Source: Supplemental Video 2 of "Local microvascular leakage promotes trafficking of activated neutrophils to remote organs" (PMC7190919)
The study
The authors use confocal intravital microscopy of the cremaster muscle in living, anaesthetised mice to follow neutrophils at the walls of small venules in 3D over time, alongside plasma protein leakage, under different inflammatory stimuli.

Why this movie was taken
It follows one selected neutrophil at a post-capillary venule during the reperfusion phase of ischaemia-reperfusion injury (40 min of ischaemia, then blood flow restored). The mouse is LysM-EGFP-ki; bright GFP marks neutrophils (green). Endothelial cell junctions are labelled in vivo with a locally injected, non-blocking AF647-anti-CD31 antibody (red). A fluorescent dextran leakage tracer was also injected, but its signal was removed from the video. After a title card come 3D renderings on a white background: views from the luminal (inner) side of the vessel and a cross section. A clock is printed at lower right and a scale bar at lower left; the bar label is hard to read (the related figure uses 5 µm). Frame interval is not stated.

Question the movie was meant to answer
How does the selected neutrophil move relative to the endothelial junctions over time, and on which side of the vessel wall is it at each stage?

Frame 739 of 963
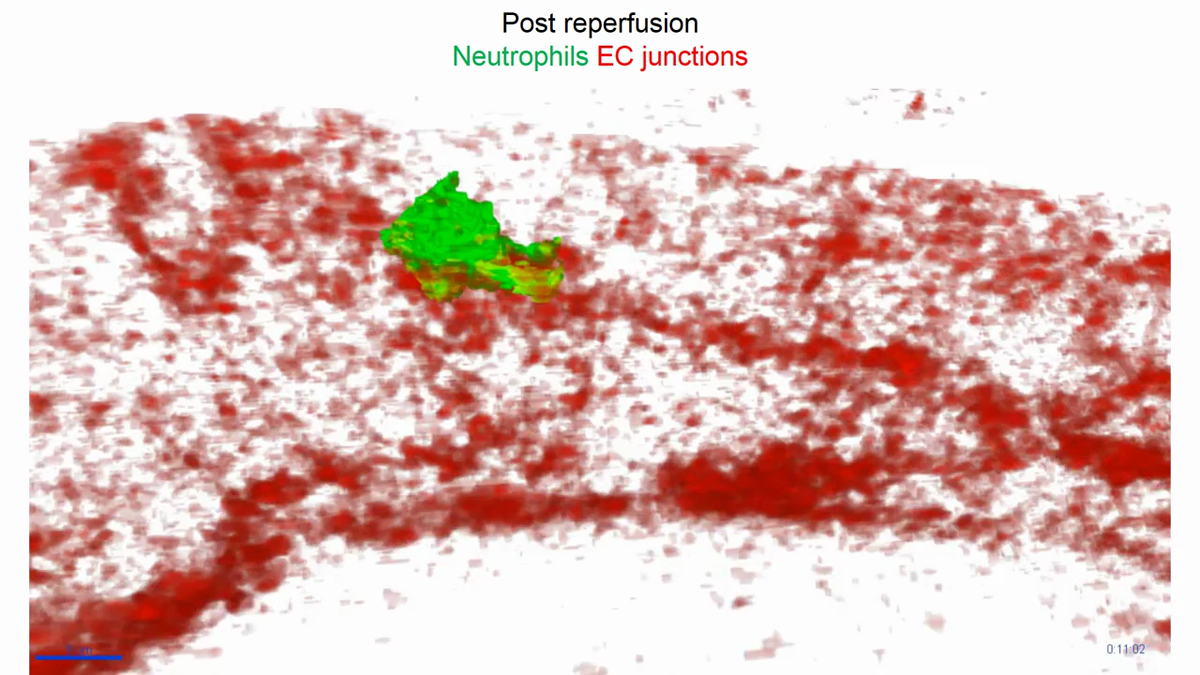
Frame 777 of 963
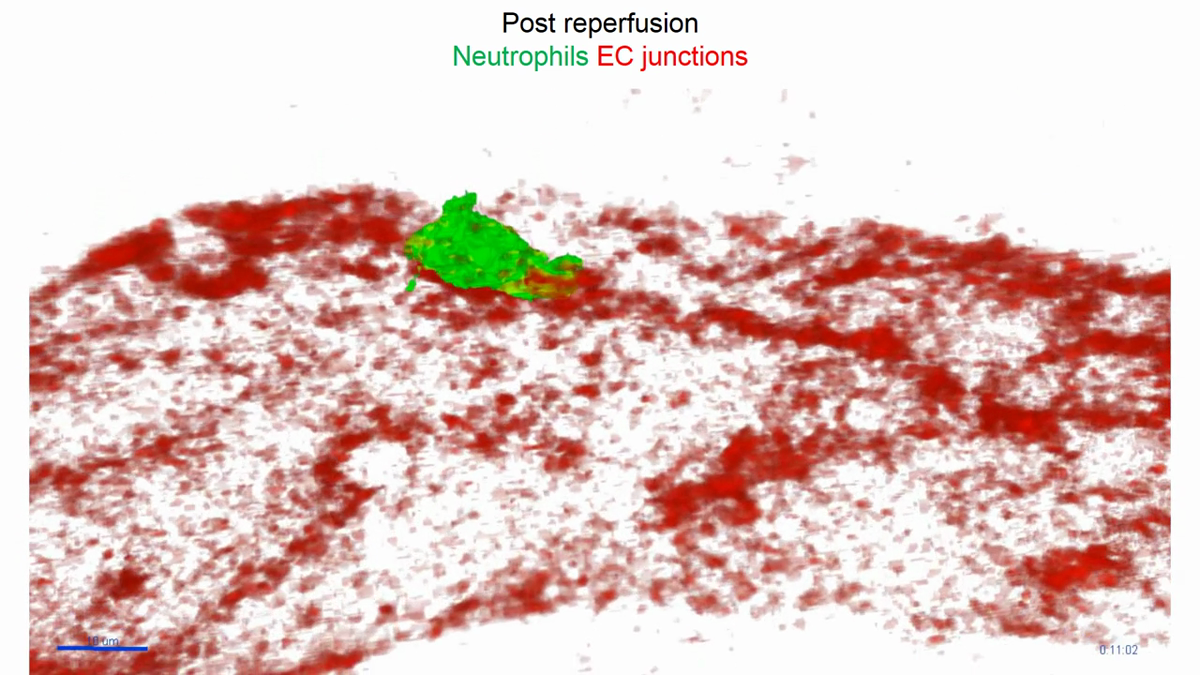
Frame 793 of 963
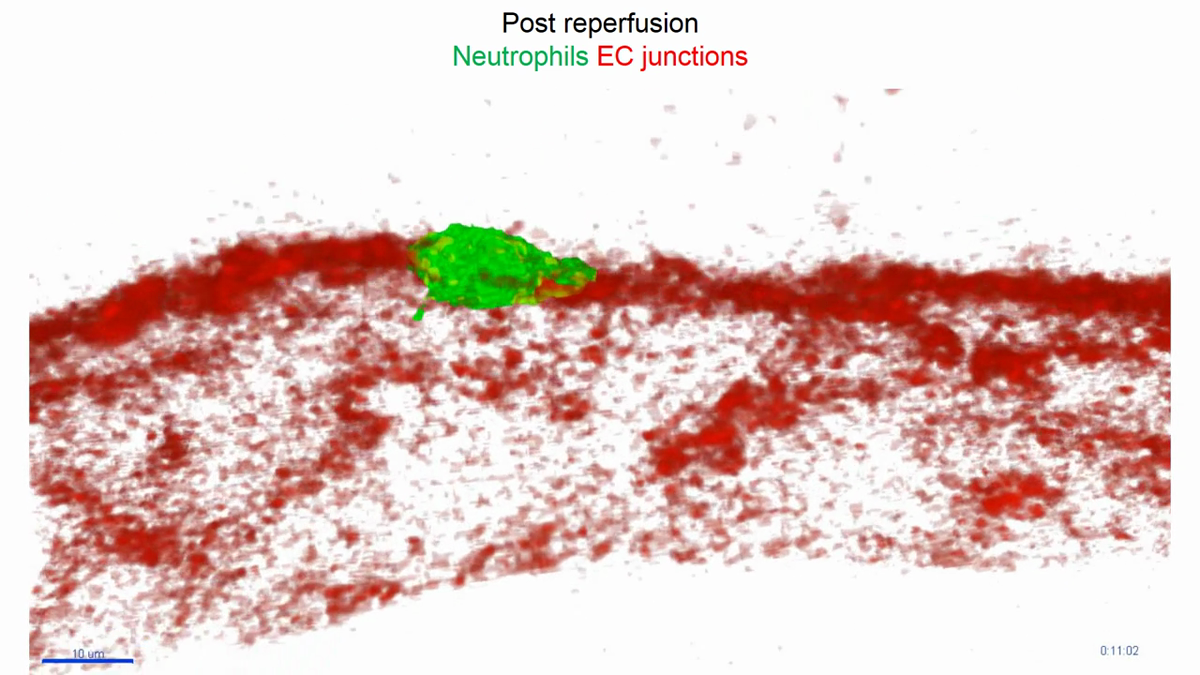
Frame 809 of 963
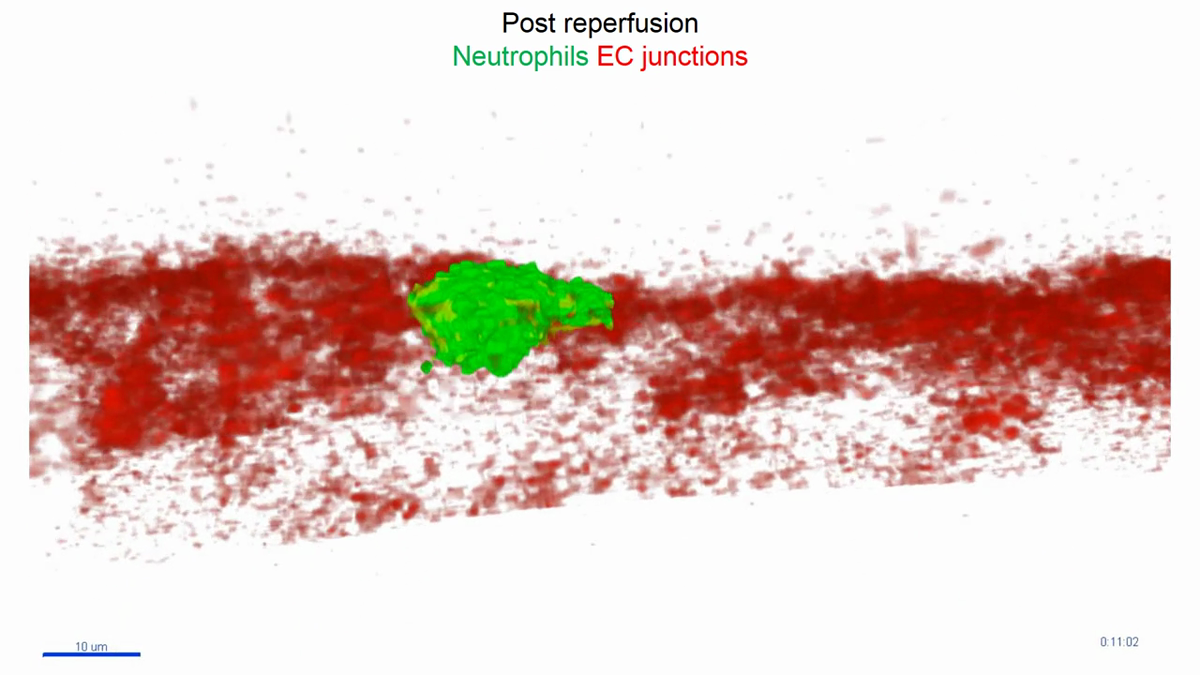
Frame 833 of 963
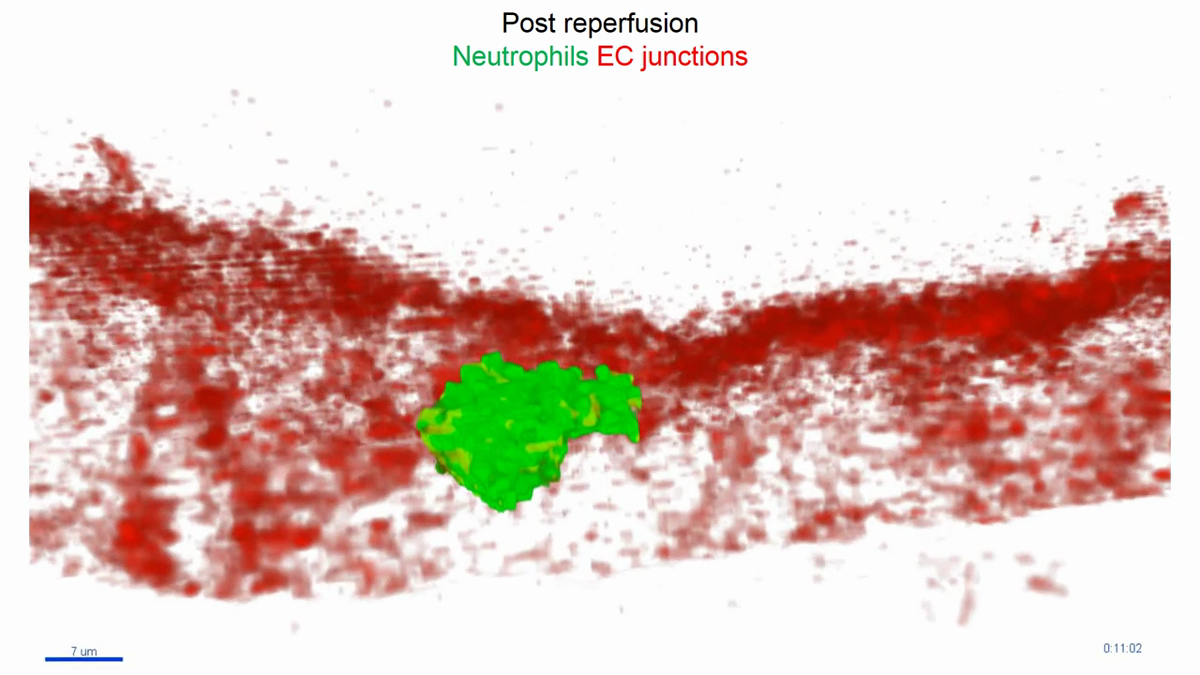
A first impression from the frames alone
The 'tail' may be a new protrusion under the junction, not the trailing rear. Frames show: at 688-715 the shrinking luminal remnant ends near the pore. At 739 the remnant is gone and a thin CD31-mixed extension reaches a few micrometres further along the border, where no part of the cell was seen before. By 963 it has become a blunt, fuller lobe. The notes read it as a retained rear, but a rear should shorten toward the pore rather than lengthen past it and gain bulk. Inference: the neutrophil may have begun crawling beneath the junction in a new direction. Subendothelial crawling is known in other venules. Small venule drift or a relaxed, flattened remnant could mimic this.

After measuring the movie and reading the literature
Neutrophil extends sideways beneath vessel lining after crossing
In the one cell that could be followed, a neutrophil that had just squeezed out of a small vein pushed a new lobe several micrometres sideways under the vessel lining, past the hole it came through, which looks like ordinary spreading or probing beneath the lining rather than a tail being dragged through.

What could not be tested comes first. There is no marker of front and rear, and after about 12 minutes other neutrophils crowd the view. Whether this lobe leads is therefore untested, and the only later measure shows no net drift toward it. Everything below rests on one cell.

A neutrophil leaving a venule passes through a gap between endothelial cells, then usually crawls beneath the lining before leaving the wall. The first reader noticed that the 'tail' of this cell grows past its entry pore once crossing is done, and suggested a new protrusion rather than a retained rear.

The observation holds. Frames 739-961 are one volume under a moving camera, with the clock frozen at 0:11:02. Frame 963 carries the same clock but is a different volume: its CD31 pattern matches 961 at 0.58, where same-volume views match at 0.92-0.98 and different volumes at 0.53-0.62. Relative to the pore, the right-hand limit of the cell goes from 2.2 um to 6.0-6.2 and then 8.0-8.2 um. The area well to the right goes from 0 to 18 and then 36-38 um2. In the last step the centroid moves about 2 um toward the lobe, beyond the 0.4 um spread between views. Supplemental Video 1, the same venule with a fixed camera, shows the same growth.

The extension lies under the endothelium. From the lumen the earlier remnant has almost no CD31 over it (0.06), while the extension is mostly CD31-mixed (0.83-0.91); from the opposite side this falls to 0.22.

The interpretation is partly supported. Growth past the pore favours an active or spreading lobe over a rear being drawn in. Against it, the luminal remnant vanishes as the extension appears, the left side also advances at 11:02, Figure 1D's arrows point away from such an extension, and its 17 min panel looks as if that tip has drawn back. Those panels could not be matched to movie frames. Spreading or probing is the likeliest reading; sustained crawling to the right is not shown.

Sub-endothelial crawling is labelled in the source figure and established in the same tissue (PMC6303217; PMC9672103). Strong deformation and sharp turns under endothelium are described in vitro (PMC8167051), as are direction changes at the junction (PMC8437435). The source text and supplement passages found do not discuss the lobe. This is one more case of a known behaviour, with a possible but unproven polarity reversal.

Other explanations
1. The last luminal material came through and lies as a relaxed rear while the cell crawls left, as Figure 1D's arrows say. About 25%. FOR: the remnant vanishes in the same one-minute step as the extension appears; Figure 1D arrows; at 11:02 the left edge and pointed top also advance by about 0.4-1.3 and 1.1-1.7 um; Video 1 shows no rightward drift. Delayed uropod detachment and elongation are known (PMC10431918). AGAINST: the lobe doubles in projected area in the next volume and the centroid shifts toward it.
2. Drift, view angle or rendering. Under 3%. FOR: the camera moves at 739-961. AGAINST: tip agrees to 0.2 um across views of one volume; 963 is a different volume by CD31 correlation; Video 1 has a fixed camera.
3. A second neutrophil merged into the isosurface. About 5%. FOR: a large neighbour lies close to the right in Video 1 at 543. AGAINST: it lies above the border and is solid green, while the extension is CD31-mixed and continuous with the cell.

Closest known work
Nearest: PMC8167051 (opened, passages): neutrophils crawling under cultured endothelium deform strongly and often turn by more than 90 degrees. Same: shape change and reorientation after crossing. Differs: in vitro. Left as new: one in vivo instance, in reperfusion, of a lobe passing back beyond the entry pore.
PMC8437435 (opened, passages): neutrophils cross under a junctional endothelial protrusion and go on underneath; about 40% change direction at diapedesis. Differs: in vitro, turn made around the crossing.
PMC6303217 (opened, passages): same method, TNF-inflamed cremaster, substantial sub-EC crawling on pericytes. Differs: stimulus; no lobe passing the pore in the passages read.
PMC9672103 (opened, passages): abluminal crawling paths, length, time, straightness. Differs: whole-cell tracks.
PMC10431918 (opened, passages): delayed uropod detachment and elongation; supports the rear rival.
PMC7190919 (source, opened): abluminal crawling as a figure label.

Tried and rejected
- Treating 739-961 as motion: rejected, one volume under a moving camera.
- Treating 963 as a rotation of 961: rejected by a check. The earlier shift-only test was ambiguous (up to 0.73 for 961 vs 963).
- Cell area of 130-139 um2 and left edge of -12 um at 739-741 from a check: not used, because the fitted scale (0.91) was poorly fixed; pairwise registration gives 108-114 um2 and about -9 to -10 um.
- Following the outline past about 12 min in Video 1: neutrophils overlap, so only a colour-based median was used, and other cells may contribute.
- Figure 1D 12 vs 17 min as a decisive refutation: not accepted, view not matched.
- A first registration script returned nothing.

